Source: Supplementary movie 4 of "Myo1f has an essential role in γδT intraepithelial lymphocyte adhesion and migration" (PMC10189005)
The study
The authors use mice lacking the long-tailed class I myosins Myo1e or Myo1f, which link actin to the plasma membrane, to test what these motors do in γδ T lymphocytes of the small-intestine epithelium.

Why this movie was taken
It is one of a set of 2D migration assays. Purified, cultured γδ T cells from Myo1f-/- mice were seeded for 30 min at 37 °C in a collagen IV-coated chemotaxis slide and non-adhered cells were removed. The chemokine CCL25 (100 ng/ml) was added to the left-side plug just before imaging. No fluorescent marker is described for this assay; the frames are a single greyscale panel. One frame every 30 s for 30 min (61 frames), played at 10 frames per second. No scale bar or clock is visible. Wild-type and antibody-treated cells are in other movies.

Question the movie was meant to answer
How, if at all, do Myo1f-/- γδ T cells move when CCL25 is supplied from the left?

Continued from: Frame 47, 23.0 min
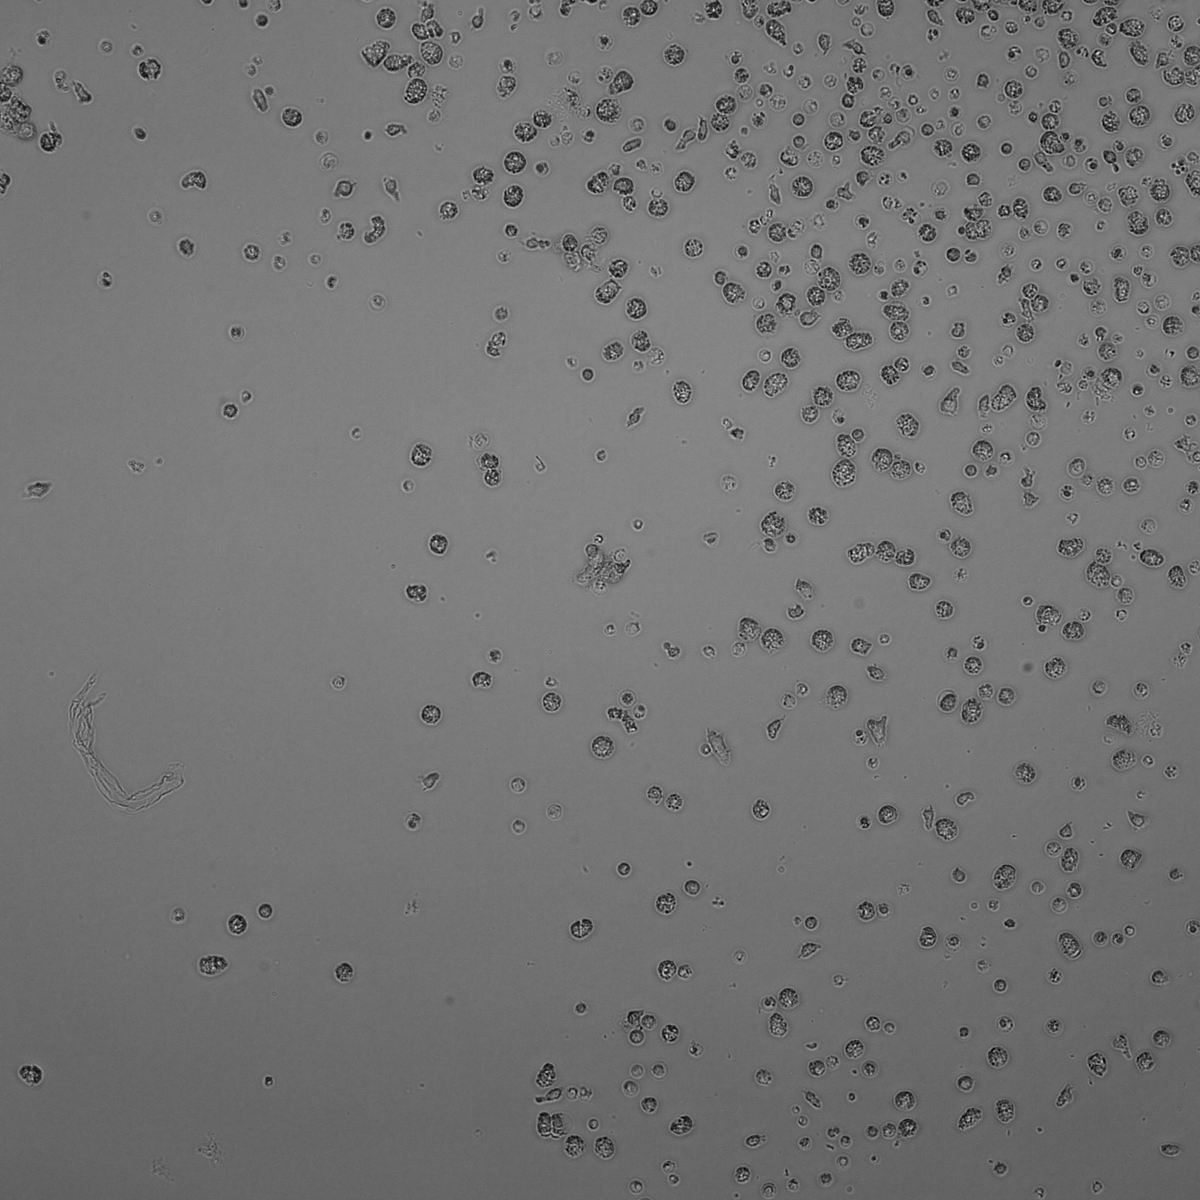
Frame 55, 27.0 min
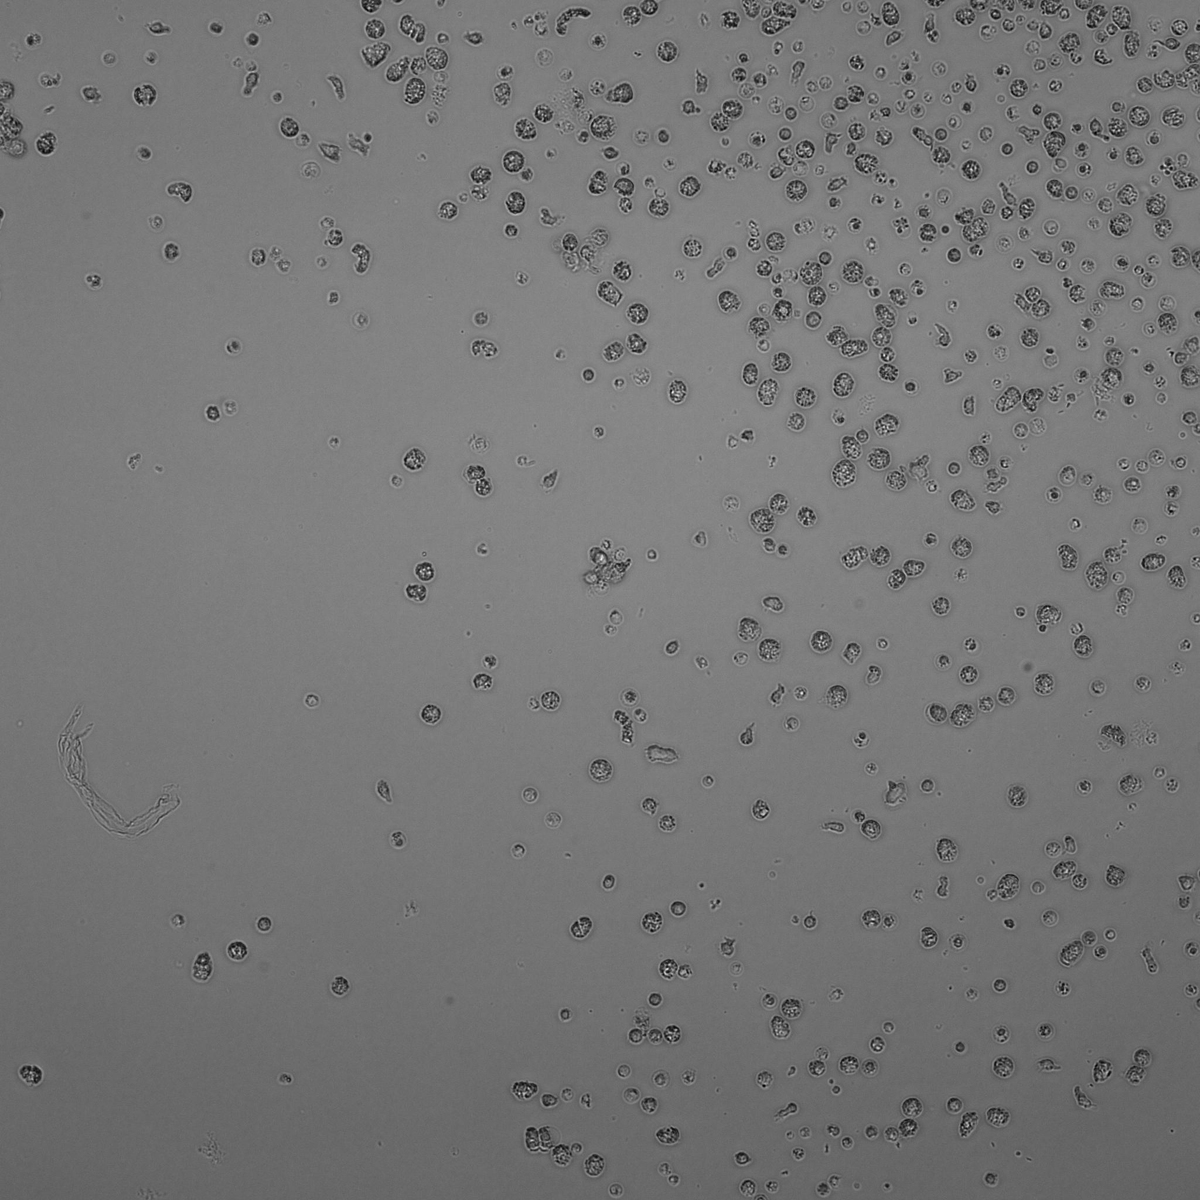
Several Myo1f-/- cells keep crawling toward the CCL25 side for minutes, which strengthens the hint of directional bias without proving gradient sensing. The far sparse-side tapered cell continues that way and leaves the field by about 25.5 min. The small cell that had left the large round ones gains about four more body lengths, changing from spindle to branched to teardrop as it goes. The broad spindle that left its round partner gains nearly two of its own lengths and stretches along the gradient, while another sparse-side teardrop advances about two, outpacing nearby round cells. Integrin grip and actin protrusion probably stay coupled to rear contraction in these cells.

Exceptions remain. A dense-region triangular cell travels mainly across the field, passes nearly stationary blasts and splays a branched outline beside one, while a small lower sparse-side cell elongates and shifts away from CCL25 against the drift. The central clump compacts without advancing.

The fibre and many loosely attached round cells slide across the field and slightly toward CCL25, while others hold firm. Flow therefore inflates some gains, and a few persistent walkers could still explain the rest.

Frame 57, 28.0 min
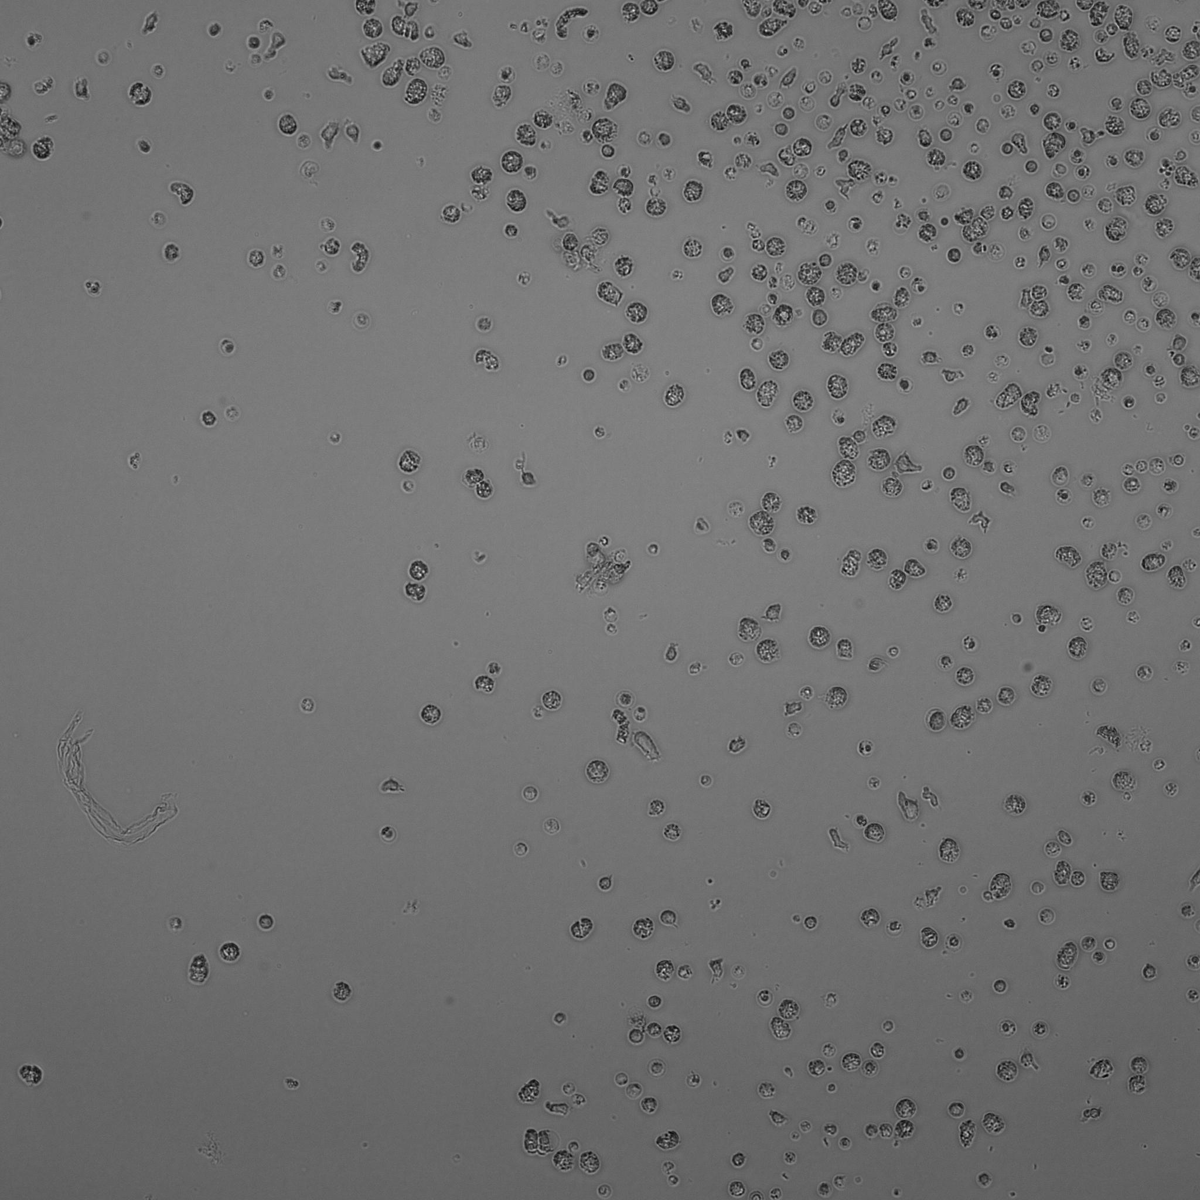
Persistence toward CCL25 continues in only some of these Myo1f-/- cells. The sparse-side teardrop that had been crawling that way gains roughly another body length over the minute and outpaces its nearest round neighbours, while its body shortens and rounds. Rear contraction probably pulls in the tail as the front keeps its grip.

Others give up their axis. The broad spindle swings from lying along the gradient to oblique, with only a modest shift toward CCL25, so its earlier alignment was not stable. The branched cell beside the blast draws into a lens with a tail, then splays into a triangle, almost in place. A dense-region triangular cell lengthens across the field and edges away from CCL25, and a peanut-shaped cell in the upper sparse area appears to move across the field and away.

The central clump loosens and spreads without advancing. The fibre slides slightly across the field and many round cells slip slightly toward CCL25, so small gains remain ambiguous and gradient sensing unproven.

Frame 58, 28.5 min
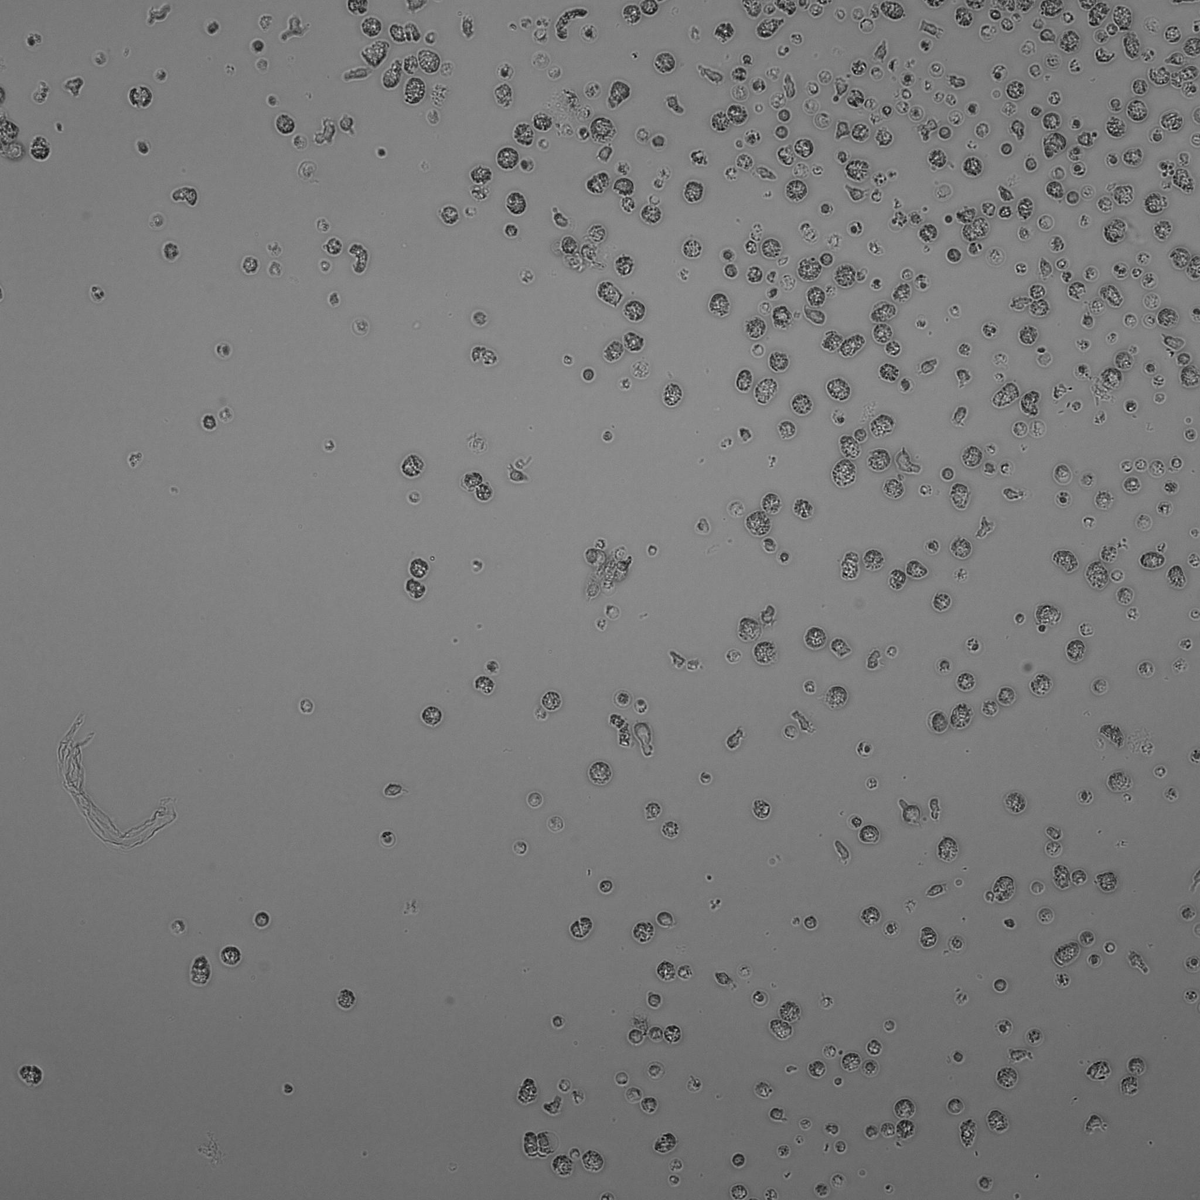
These Myo1f-/- cells mostly rebuild their axes over this half minute, and the few that gain ground do not share a heading. In the upper sparse area, the peanut-shaped cell stretches out and moves about a body length further across the field and away from CCL25. A tapered cell nearby also heads away, lengthening until it reaches the upper clump.

Elsewhere, a round dense-region cell becomes a teardrop almost in place, while a spindle lower down contracts into a rounded body with one thin process. An oval cell near the sparse edge gives up its frilled end and splays into a triangle; it points a new tip toward CCL25, but its body shifts slightly away until it touches a small neighbour. Actin protrusion and myosin II contraction probably remain out of step between neighbours. In the central clump, one member draws into a distinct lobe pointing across the field rather than toward the chemokine.

The fibre is nearly still and round cells jostle in mixed directions, so drift explains little. The hint of bias toward CCL25 gains no support here.

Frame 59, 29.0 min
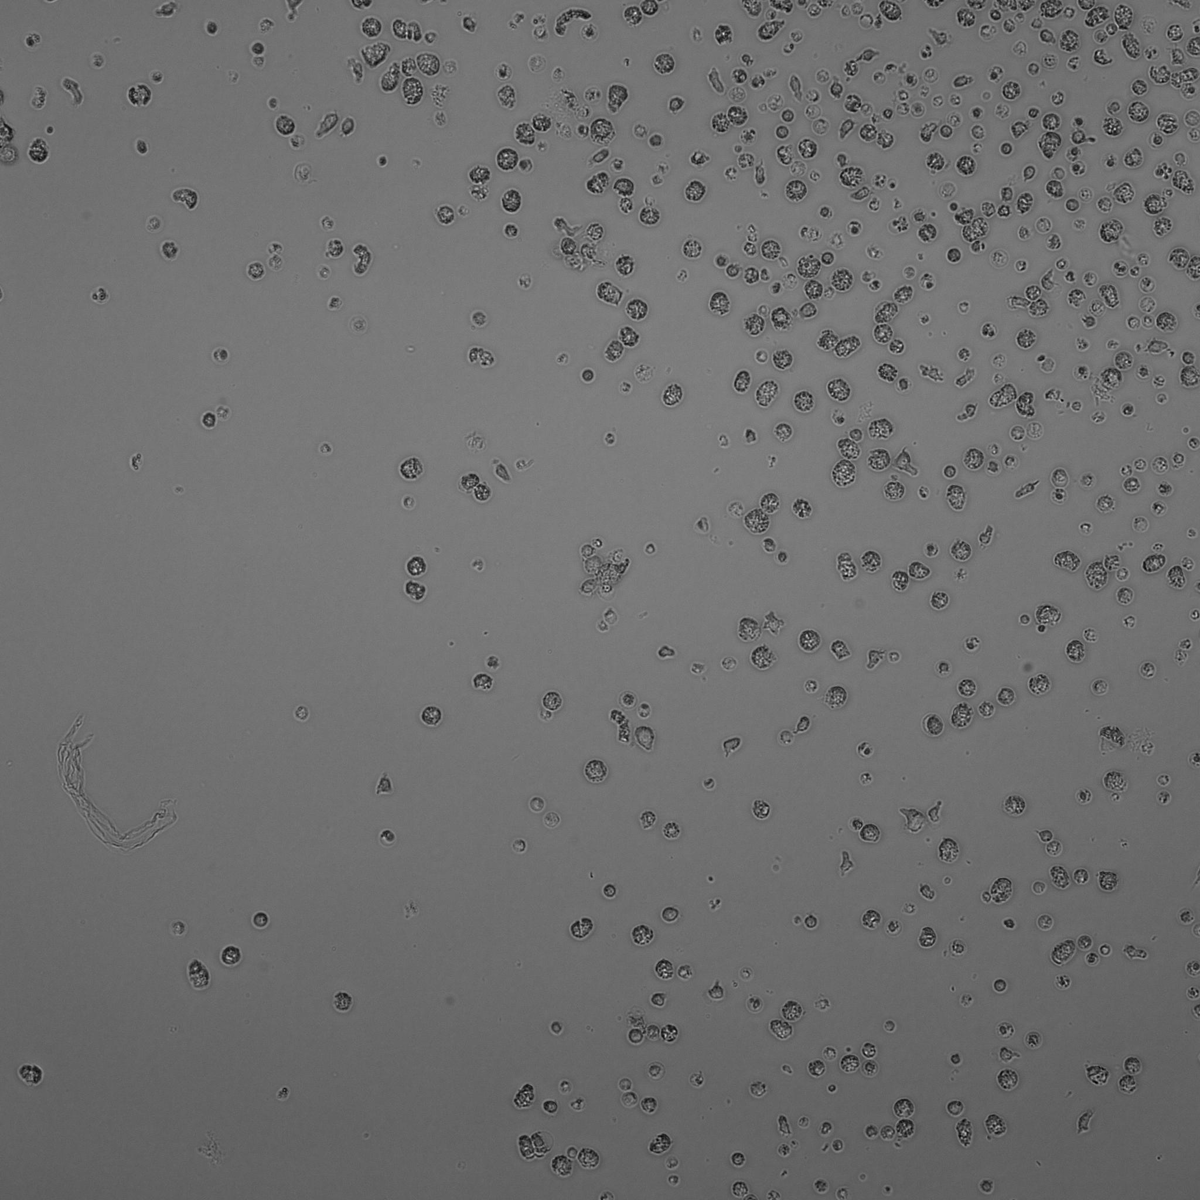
Single Myo1f-/- cells keep regaining a front and rear, and two now gain ground toward the CCL25 side. The triangular cell near the sparse edge pulls away from its small neighbour, which shifts the opposite way, and condenses into a compact oval. In the sparse area, a branched cell becomes a spindle and separates from the pale cell beside it. With the fibre nearly still, these separations are probably active, pairing a gripping front with a contracting rear.

The same half minute also brings opposite and undirected changes. A dense-region teardrop lengthens into a slender spindle and moves away from CCL25, while a small cell at the upper clump extends a bent process toward the clump, also away. The rounded body with one thin process fans into a broad triangle almost in place, and a cell beside a large blast becomes star-shaped. The central clump withdraws its lobe and compacts. Two short gains do not change the reading: motility is retained, but gradient sensing remains unproven.

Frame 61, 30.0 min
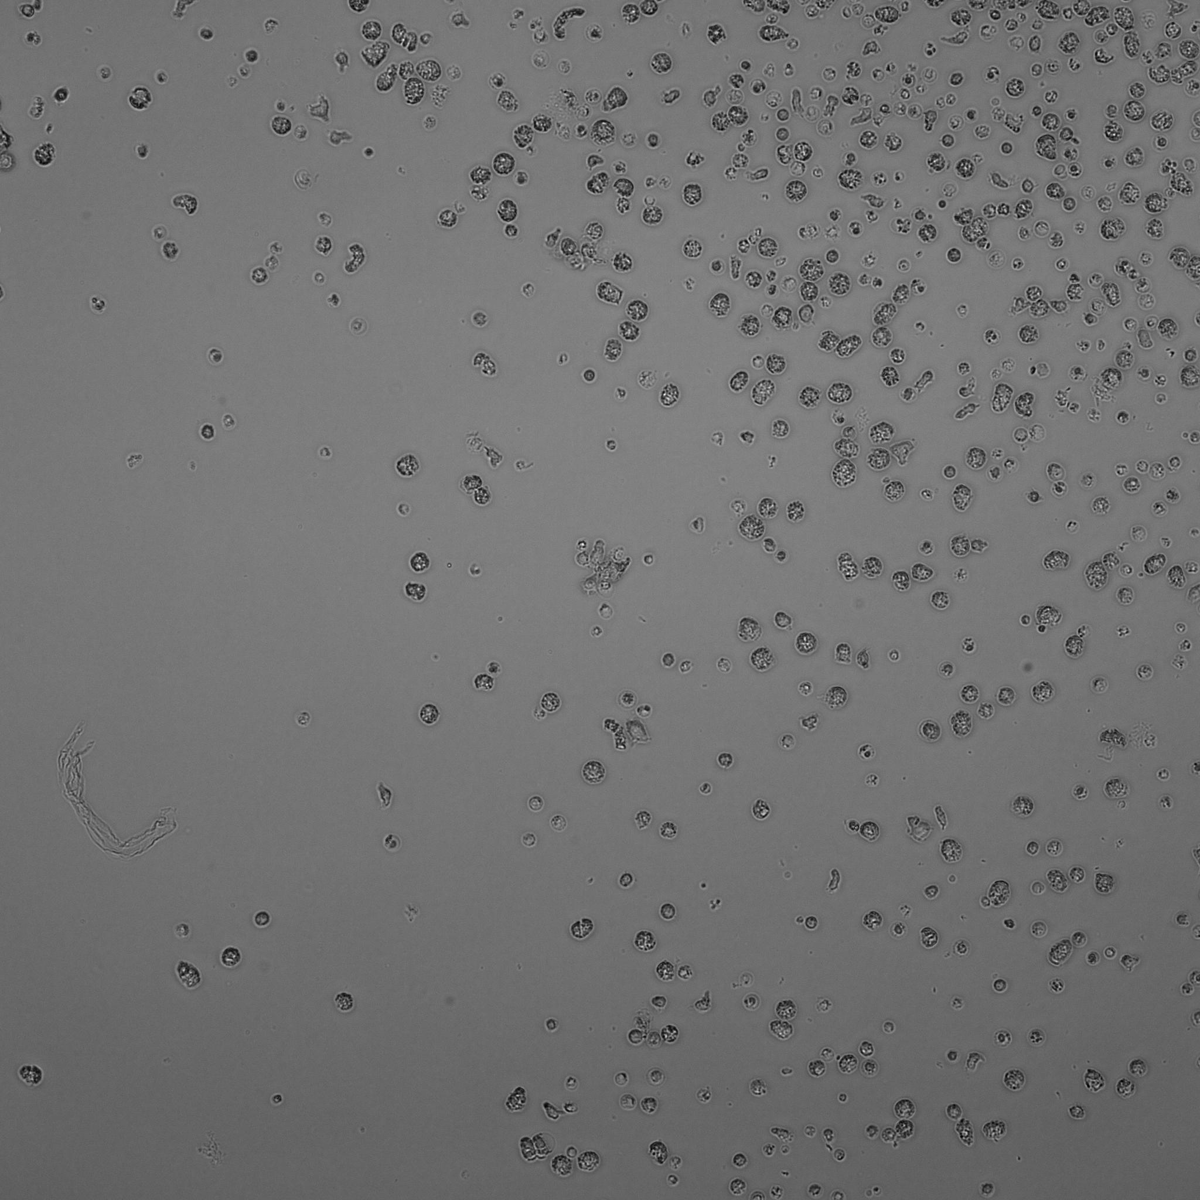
The recording ends with Myo1f-/- cells still building and dismantling fronts, without a common heading. Contraction dominates in several: the star-shaped cell beside the large blast smooths by 29.5 min and ends as a sphere, and the dense-region spindle splays into a wedge, then condenses almost in place. Others protrude. Near the lower edge a round cell draws out a bent, tapered body, and two neighbours in the upper sparse area spread into branched and tailed shapes. Myosin II and actin assembly probably alternate in each cell.

The sparse-area spindle moves roughly a body length obliquely toward CCL25, leaving the small pale cell behind and reaching a different pale cell ahead of it, so its run is still going. The oval near the sparse edge stretches into a tapered form at 29.5 min and ends as a compact sphere with little net travel. The fibre drifts slightly, mostly across the field, and the central clump loosens without advancing.

After 30 min most cells remain far from the CCL25 side. Polarity and crawling clearly survive without Myo1f; judging chemotaxis or speed needs tracking, drift correction and wild-type comparison.

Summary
In responding T cells, CCR9 signalling from CCL25 normally promotes Rac-driven actin assembly and integrin grip, while myosin II pulls in the rear. These Myo1f-/- γδ T cells begin mostly round and weakly spread, with a minority already elongated. By 1.0 min, some remodel within 30 s and crawl. Motile cells then alternate between spheres, spindles, triangles and branched forms, probably because competing protrusions are repeatedly cleared by contraction; a round outline is often only a phase, and some round cells become active, as one does at 4.0–5.0 min. Headings are mixed. One sparse-side cell crawls about seven body lengths toward CCL25 from about 10 min until it leaves the field near 25.5 min, while another goes about as far away from it between 10 and 23 min. The longest run begins near 17.5 min, when a small cell leaves a group of large round cells and covers about a dozen body lengths toward CCL25 by 30.0 min; a broad spindle gains about five from 19.0 min. Drift runs mainly across the field throughout, with a weaker component away from CCL25 at first and slightly toward it later. At 30.0 min most cells remain round and far from the source.

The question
The movie answers partly. Myo1f-/- cells clearly polarise, crawl and turn, and several hold a course for 10 min or more past nearly stationary neighbours, which drift cannot explain. Only a minority move far, however. Attraction to CCL25 is not shown. The best evidence for it is the longer runs after about 17.5 min, but a rough drift-corrected count of long runs over the whole movie is near balance (25 toward, 19 away), and cell numbers on the CCL25-facing third hardly change. The same count in the wild-type movie gives 26 and 15, and in the anti-CCR9 movie 3 and 14, but each is one field and links in crowded areas are unreliable. In the wild-type movie round cells also slide toward CCL25 together, so uncorrected displacement would overstate attraction. Whether losing Myo1f reduces speed, persistence or steering needs careful tracking across replicate fields and a measured gradient.

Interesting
Passive movement differs between round cells. One near the lower sparse edge stays almost fixed for 30 min, while a small one near the fibre is carried far, partly alongside it. Grip on collagen IV may vary, although local flow could differ; moderate confidence. Calibrated shear and α1β1 blockade, with flow-tracking beads, would separate these.

Longer runs toward CCL25 cluster after about 17.5 min, although one had begun by about 10 min: between 16 and 24 min, drift-corrected movers toward CCL25 outnumber those away about two to one, whereas in the first 8 min they do not. The gradient may have matured, but the excess fades by 24–28 min and a few random walkers could suffice; low confidence. Fluorescent dextran of similar size could report the gradient, with no-chemokine, uniform-CCL25 and reversed-source controls.

The central clump repeatedly extends and withdraws processes, often on its CCL25-facing side, for example at 4.0–5.0, 10.0, 14.5 and 20.0 min, yet only slips across the field. Those extensions come from members already lying on that side, so geometry may explain their direction. Cell-cell contacts may oppose members' pulling; I am confident of the behaviour, not the cause. Labelled actin, traction microscopy and blocking E-cadherin–CD103 or LFA-1–ICAM contacts, if present, could test it.

